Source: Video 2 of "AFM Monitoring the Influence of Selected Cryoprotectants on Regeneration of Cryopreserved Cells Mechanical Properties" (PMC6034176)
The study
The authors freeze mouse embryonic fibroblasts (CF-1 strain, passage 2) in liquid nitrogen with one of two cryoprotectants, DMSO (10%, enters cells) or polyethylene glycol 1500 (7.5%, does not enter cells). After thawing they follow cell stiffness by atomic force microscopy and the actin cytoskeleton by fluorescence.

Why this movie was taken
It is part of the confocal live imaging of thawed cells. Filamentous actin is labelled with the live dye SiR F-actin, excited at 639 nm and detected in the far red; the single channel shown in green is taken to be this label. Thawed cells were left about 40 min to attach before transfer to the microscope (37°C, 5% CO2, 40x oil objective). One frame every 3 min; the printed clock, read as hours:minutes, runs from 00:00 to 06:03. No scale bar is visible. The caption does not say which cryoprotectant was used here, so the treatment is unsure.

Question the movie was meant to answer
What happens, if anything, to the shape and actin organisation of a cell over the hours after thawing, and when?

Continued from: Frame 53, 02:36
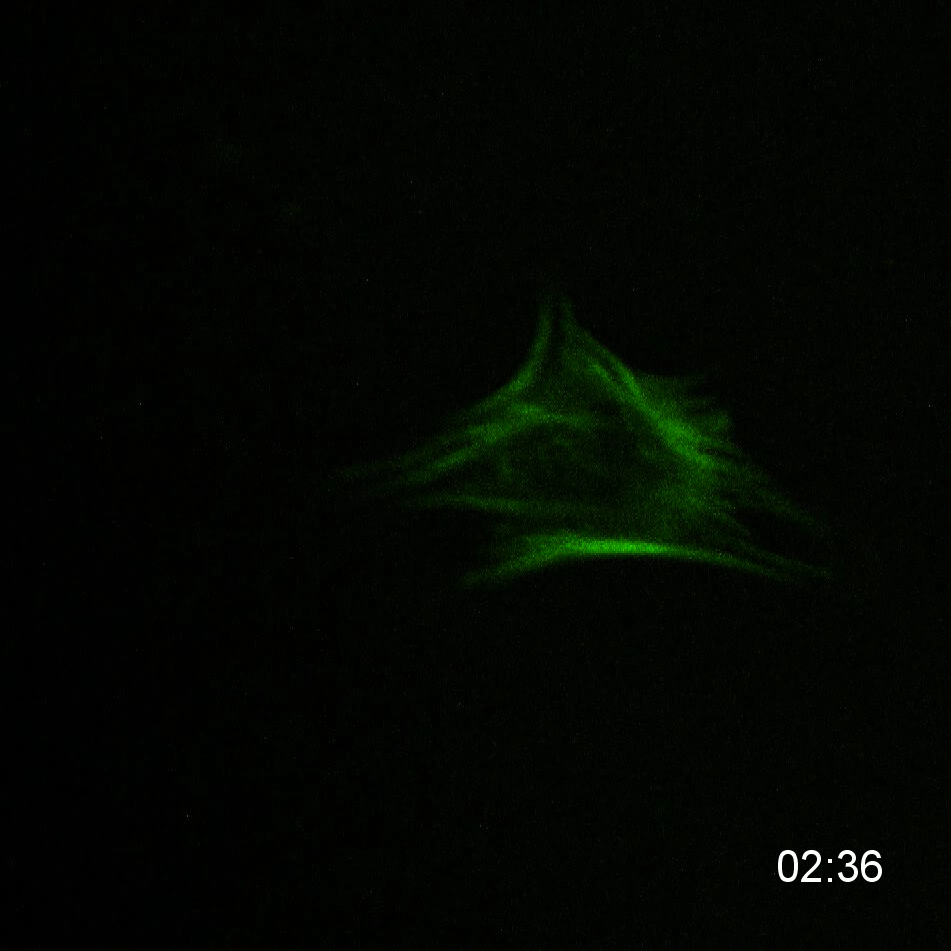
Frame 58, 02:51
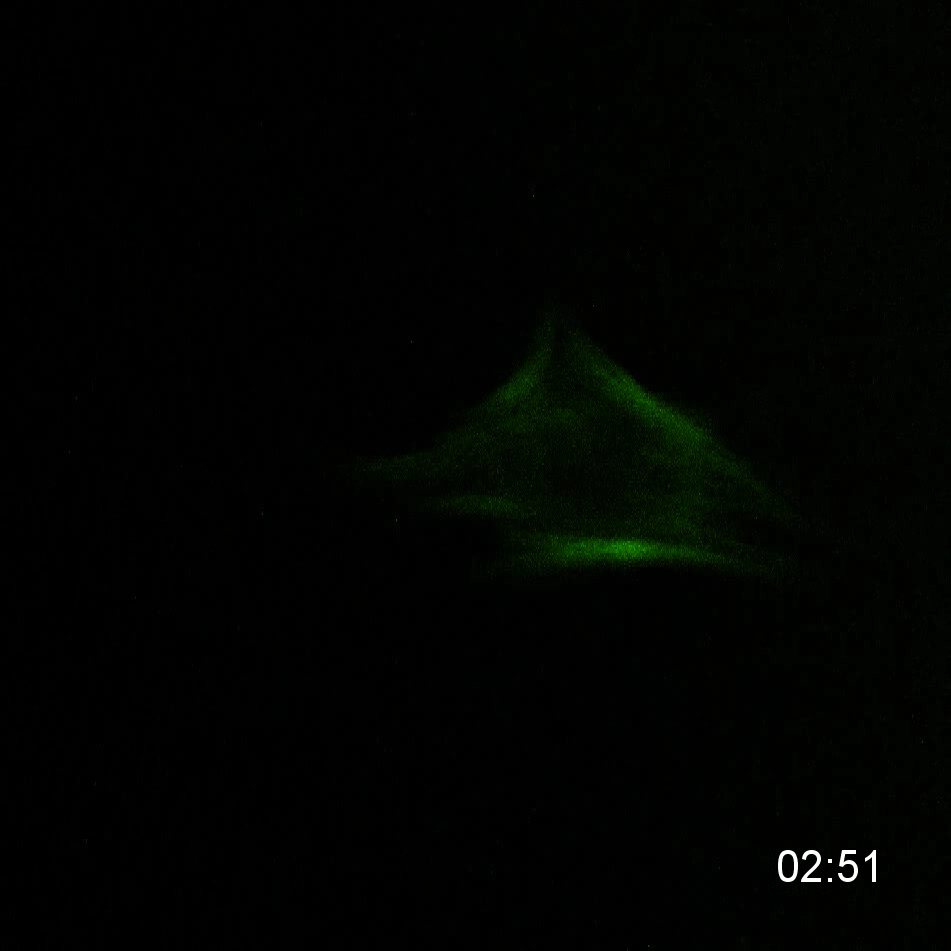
The fibroblast is probably clearing the frayed margin left by its lost upper-right corner, so that its free edge now follows the tension bundle behind it. The short F-actin spikes are still distinct at 02:39, shorten by 02:42, are stubs at 02:45 and are gone by 02:48. A nearly straight flank then runs from the upper spike to the lower-right corner. Over the same minutes the paired oblique bundles blend into one band along this edge. After an adhesion lets go, retraction fibres commonly shrink or detach and cortical tension smooths the margin, which would fit this slower follow-up to the quick pull-back.

The whole cell also dims and blurs, especially the left bundles, nuclear-region strands and both ends of the lower arc. Focus rising off the basal plane, with some bleaching, could cause this and hide thin spikes, so neither their complete loss nor true bundle fusion is certain. The upper, left and lower-right corners stay put and the arc remains brightest mid-span, so the cell still looks spread and tensed, with no sign of general rounding.

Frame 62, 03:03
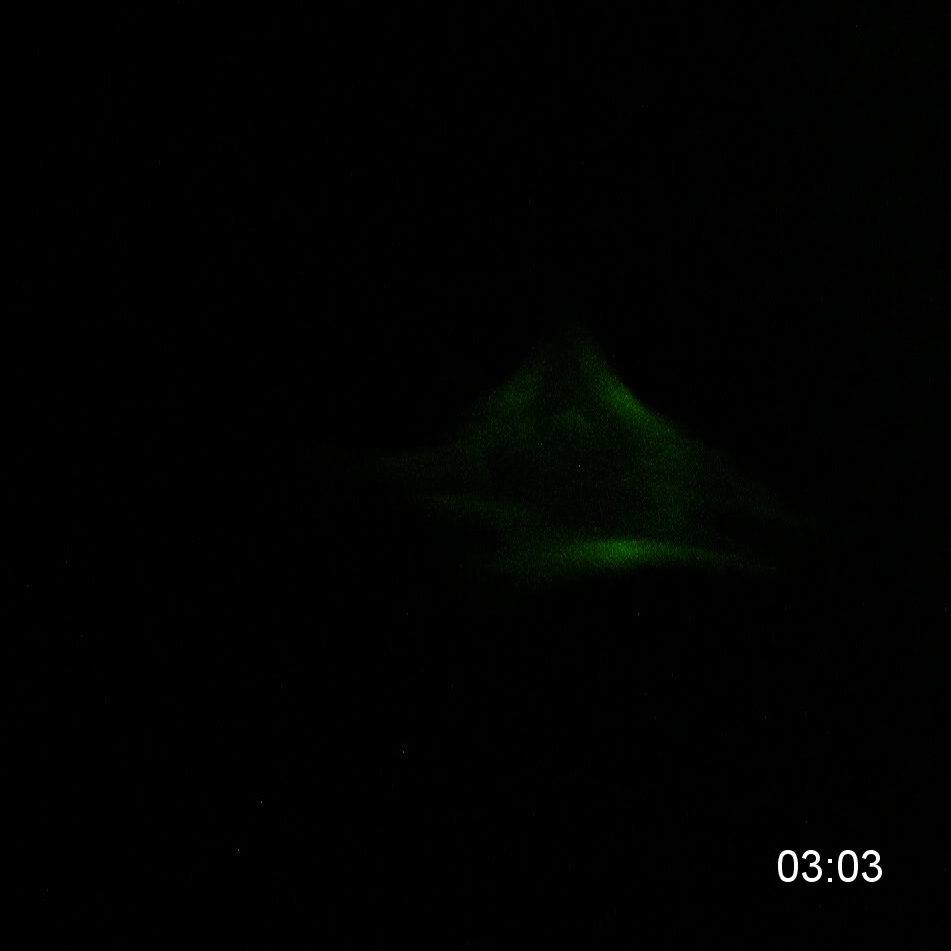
The fibroblast's upper-right edge is probably being pulled inward between its upper and lower-right corners. The nearly straight flank of 02:51 becomes concave, gradually from about 02:57 to 03:03. Its F-actin band steepens and shortens toward the upper spike, while a diffuse band grows clearer down the right side of the nuclear region toward the lower arc. This would fit myosin tension drawing in an edge that lost its corner adhesion, with some filaments now running closer to the nucleus.

A rising focal plane could give much the same picture, because a higher section through a mound-shaped cell is narrower. The spike tip, left strand and left bundles fade together, and a small arc of F-actin stays visible at the upper border of the nuclear region, perhaps actin over the nucleus. Spike retraction and bundle disassembly are therefore unproven, and bleaching may add to the dimming.

The lower arc stays in place and brightest mid-span, and faint extensions still reach the left and lower-right corners, so the cell has not visibly rounded up.

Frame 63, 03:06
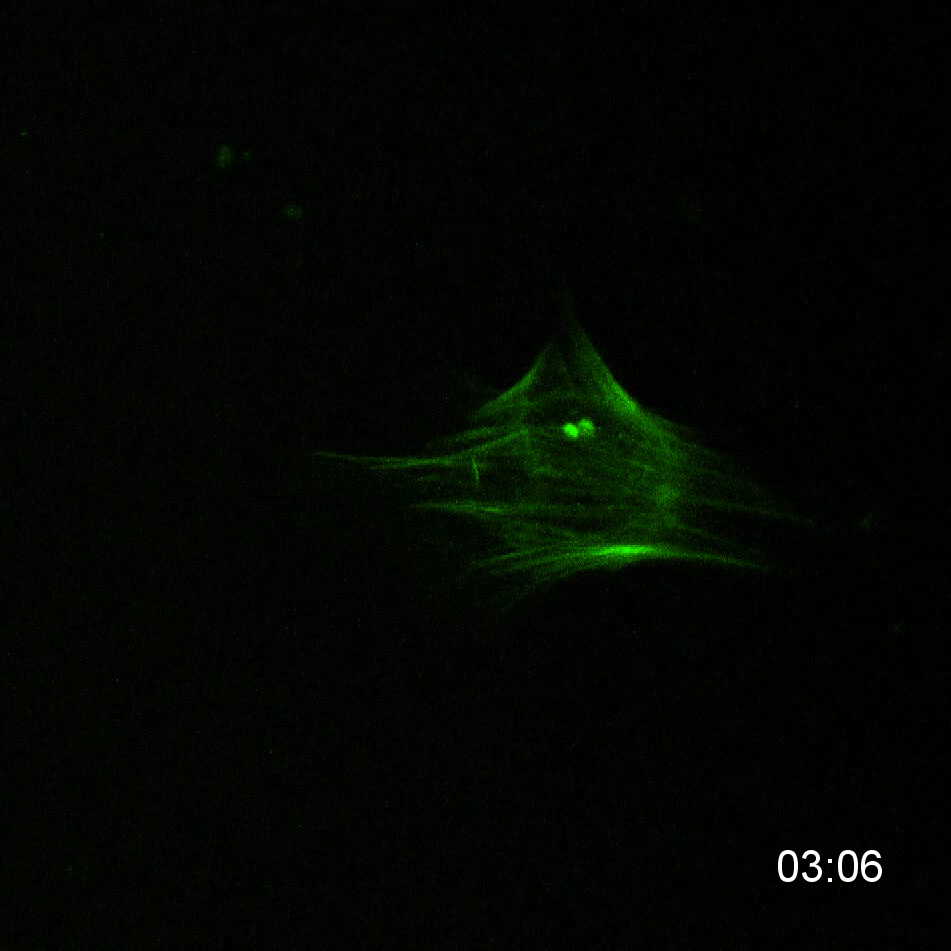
The fibroblast has kept its contractile network and its anchorage through the long dim period. In a single three-minute step SiR F-actin again resolves fine stress fibres in every region, now including fibres crossing beneath the nuclear region, the upper spike regains its tip, and a long bundle reaches far to the left. Out-of-cell debris returns at the same moment, so refocusing near the basal plane explains this far better than sudden assembly. The fading of the spike and left bundles from about 02:39 to 03:03 was therefore mostly focus loss, not retraction or disassembly.

Remodelling during that period holds up in this sharper view. The upper-right edge is still concave beside the spike, at the same place as at 03:03 and well inward of where it stood at 02:39, so the inward pull after the corner was lost is real rather than a focus effect. Faint fibres still run beyond its band toward the lower-right corner. The lower arc, still brightest mid-span, splays at its left end into several strands, suggesting tension shared among multiple adhesions (unlabelled).

Two bright round bodies lie in the nuclear region, near the earlier arc. They could be actin-coated vesicles, aggregates or trapped dye.

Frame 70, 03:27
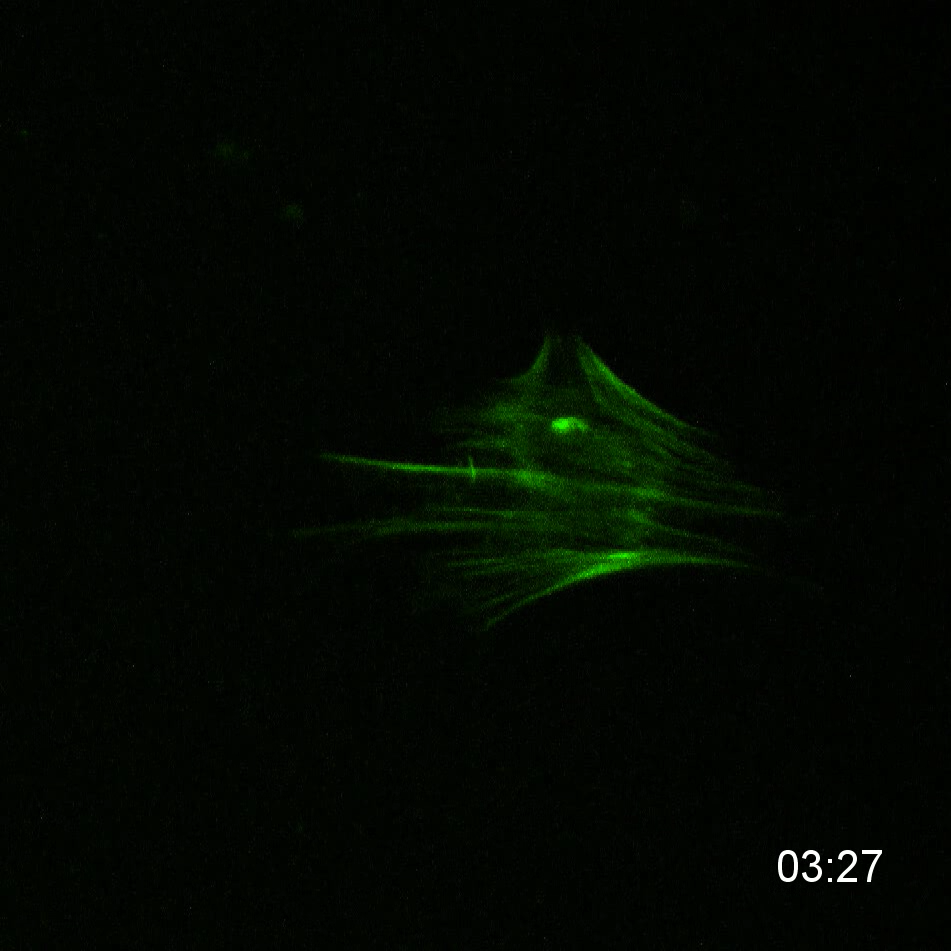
The fibroblast is shifting its pull from the upper spike to a left–right axis. The spike's fine tip shrinks by 03:09 and is gone by about 03:12, leaving two blunt F-actin strands. Because the left bundles sharpen over the same period, this looks more like real retraction than the earlier focus-related fading, though the tip could be leaving the plane. The upper-left flank then hollows and frays between 03:12 and 03:18, perhaps as weak adhesions release.

Meanwhile the long left bundle, first bent upward at its inner end, straightens by 03:18, and by 03:27 it lines up with fibres reaching the right side, as expected of fibres realigning under myosin tension. A second bundle below it reaches much farther left, and the lower arc's left strands gather and extend outward, probably on newer adhesions. On the upper-right flank, the thick band opens into several fibres.

The short rod left of the nuclear region pivots within minutes, so it is unlikely to be a stress fibre anchored at both ends. The two round bodies press together, which fits mobile vesicles or aggregates.

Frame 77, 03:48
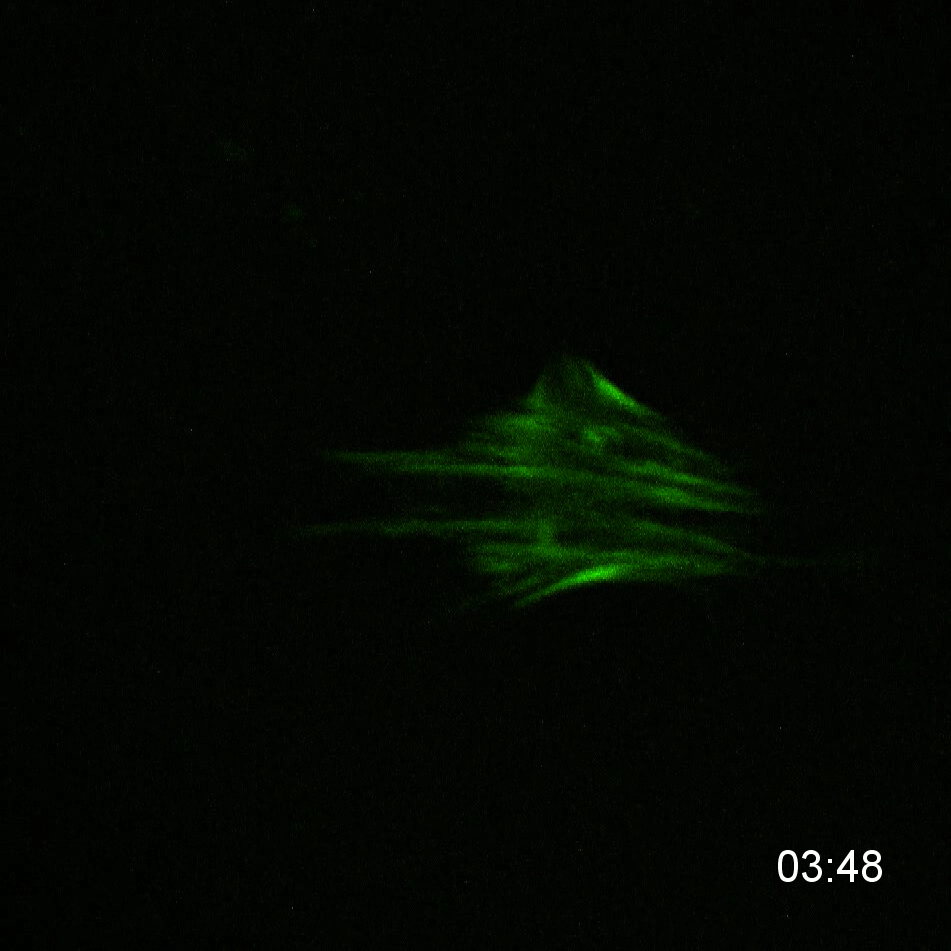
The fibroblast continues to narrow across its left–right axis, keeping long anchors at the sides while its upper and lower margins draw in. The upper tip recedes slightly and its two F-actin strands close into a blunt apex. The lower arc's left end also pulls inward, mainly after 03:36, and the arc becomes shorter and less concave. The cell's F-actin is now roughly 15% shorter from top to bottom, yet both left bundles still reach almost as far. On the right, fine fibres appear to gather into a few thick bundles from about 03:42, and a faint process extends beyond the lower-right corner. Unequal adhesion strength under myosin tension could produce this elongation, though adhesions are unlabelled.

Debris and fine fibres soften gradually, so focus drift may exaggerate the narrowing and bundle thickening. It may also explain why the round bodies fade and the short rod, still visible at 03:42, disappears by 03:45. Their disassembly is unproven, and neither end is clearly a leading edge.

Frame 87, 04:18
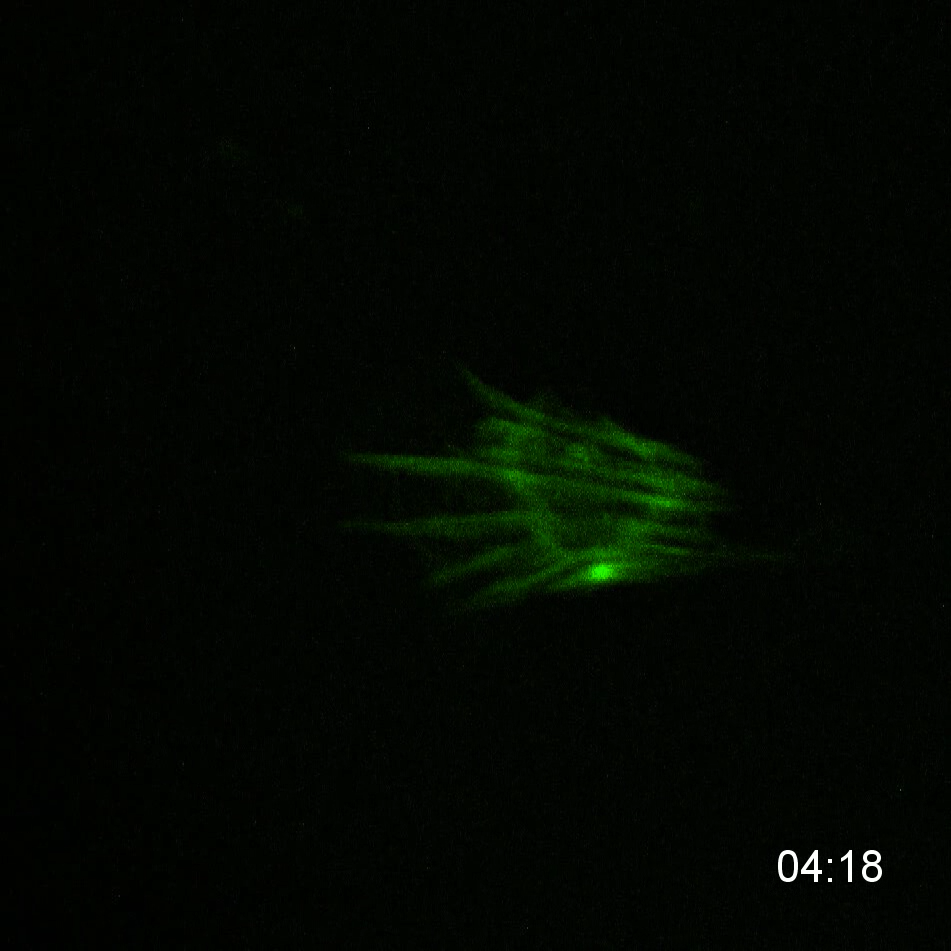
The fibroblast gives up its upper anchor and begins shortening along the axis it had been stretching. SiR F-actin holds the blunt apex until about 04:09, but its right-hand strand shortens by 04:12. By 04:18 the apex is gone, and a fibre slanting toward the upper left, first visible about 04:12, joins the nearly parallel set. This hold, then quick rearrangement, fits an adhesion (unlabelled) failing under tension, with fibres swinging toward remaining anchors.

Meanwhile the left bundle tips and right margin draw in, and the thin right process shortens gradually from about 03:57. The main F-actin span narrows by roughly 10%, so elongation has not continued. The lower arc compacts from 04:00 into a bright knot with strands fanning left, perhaps where myosin gathers converging filaments.

A round body sharpens again at 03:54 along with debris, so its earlier fading was mostly focus drift. Renewed softening by 04:18 may hide thin tips and exaggerate the shortening, but many stress fibres remain, so this is not rounding up.

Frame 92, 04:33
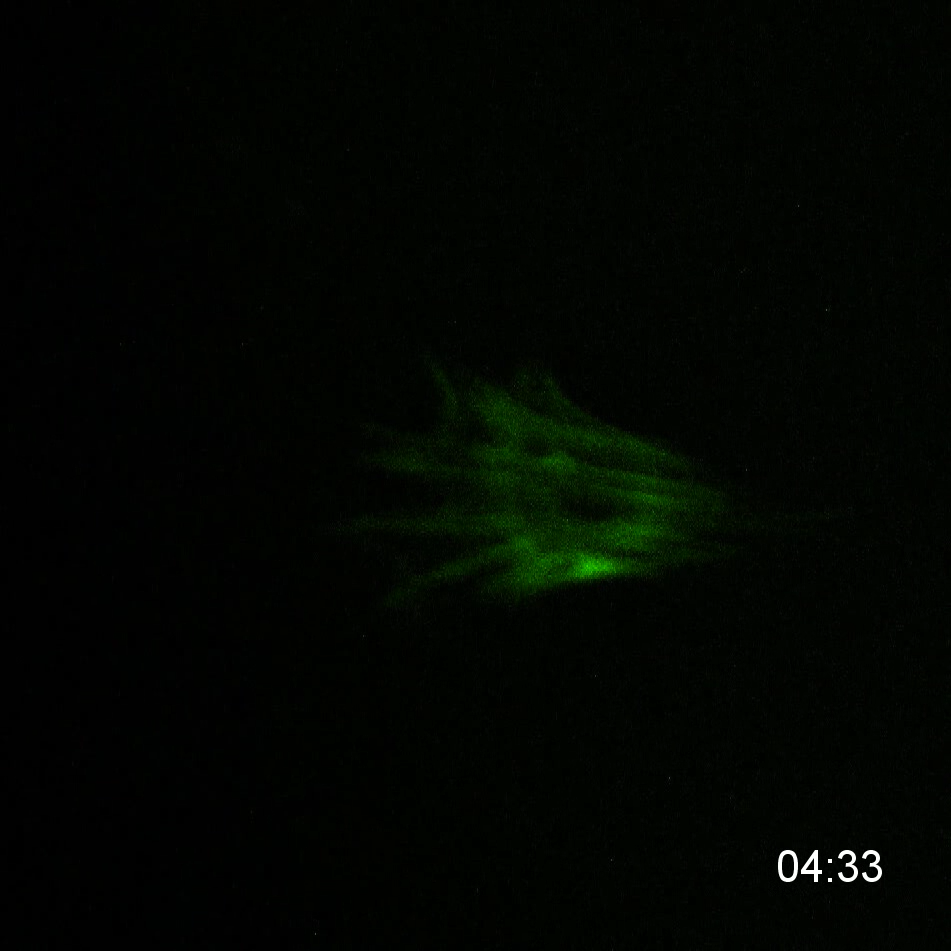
The fibroblast is probing outward again at several edges, so the shortening seen by 04:18 has not become a general retraction. At its upper-left margin, the single slanting F-actin fibre gives way to a broader, frayed corner. Extra strands appear from about 04:24, and by 04:33 there is a thin outer strand, a blunt stub and a separate short spike. The lower-left bundle also reaches farther out. On the right, the original thin process keeps shortening, but a second, very faint strand appears just above it from about 04:24 and reaches farther. These extensions show up while the cell as a whole dims, so fading alone cannot explain them; new protrusions testing for adhesions (unlabelled) are likely, although some could be existing fibres entering the focal plane.

Debris on the glass fades into the background over the same minutes, so the section is rising and weakening elsewhere is hard to judge. The upper of the two long left bundles dims and divides into two faint strands while its visible tip draws back slightly, and the lowest strands and the bright knot blur together into a broad patch; defocus could produce most of this. Parallel stress fibres persist on the right, and no stable front has emerged.

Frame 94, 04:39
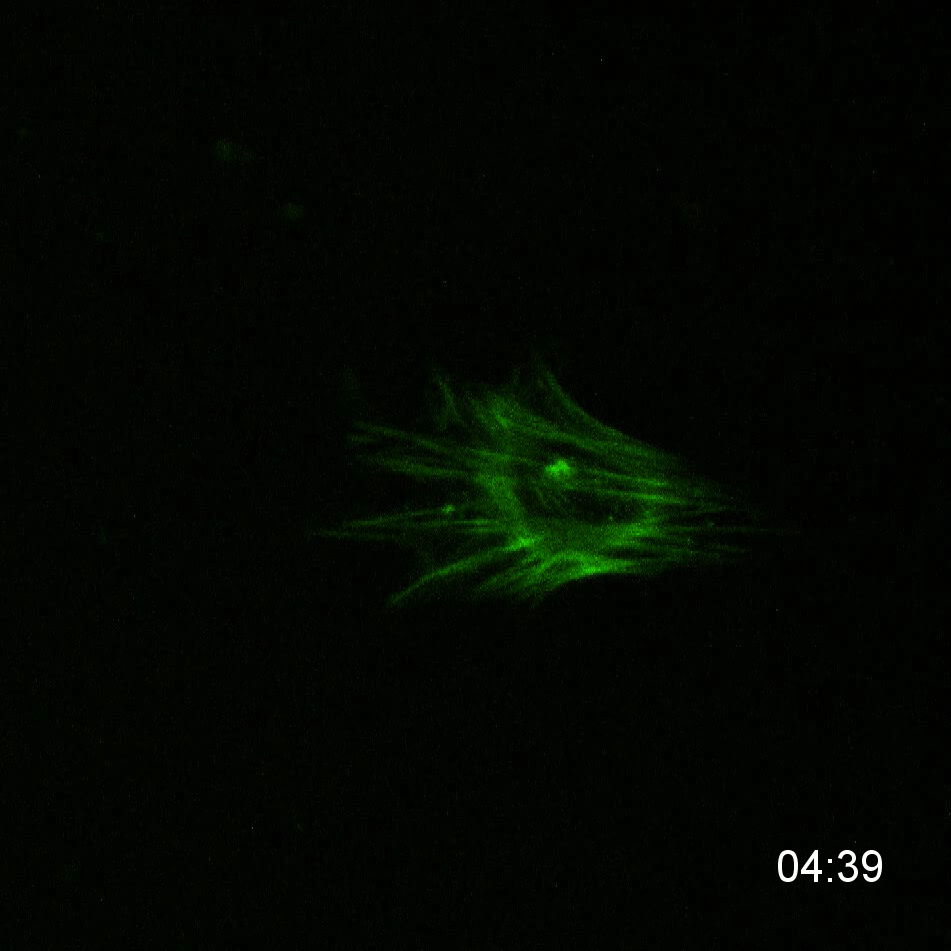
The fibroblast still has an extensive, anchored stress-fibre network more than four and a half hours into the recording, and little of it seems to have changed in these six minutes. SiR F-actin changes only slightly by 04:36, then at 04:39 sharpens everywhere at once as out-of-cell debris reappears, so a return to the basal plane explains this better than new assembly. The upper left bundles reach far out as two or more distinct fibres. The bright lower patch resolves into separate strands fanning from a short concave arc, so tension there is carried by several cables rather than one mass.

The frayed upper-left spikes persist in this sharper view, supporting real protrusions or retained attachments there. The thin strand on the right looks crisper but shorter than its faint trace at 04:33; it may have retracted or its tip may lie above this plane. A bright body persists in the nuclear region, with fine oblique strands beside it, probably actin around a long-lived vesicle or aggregate.

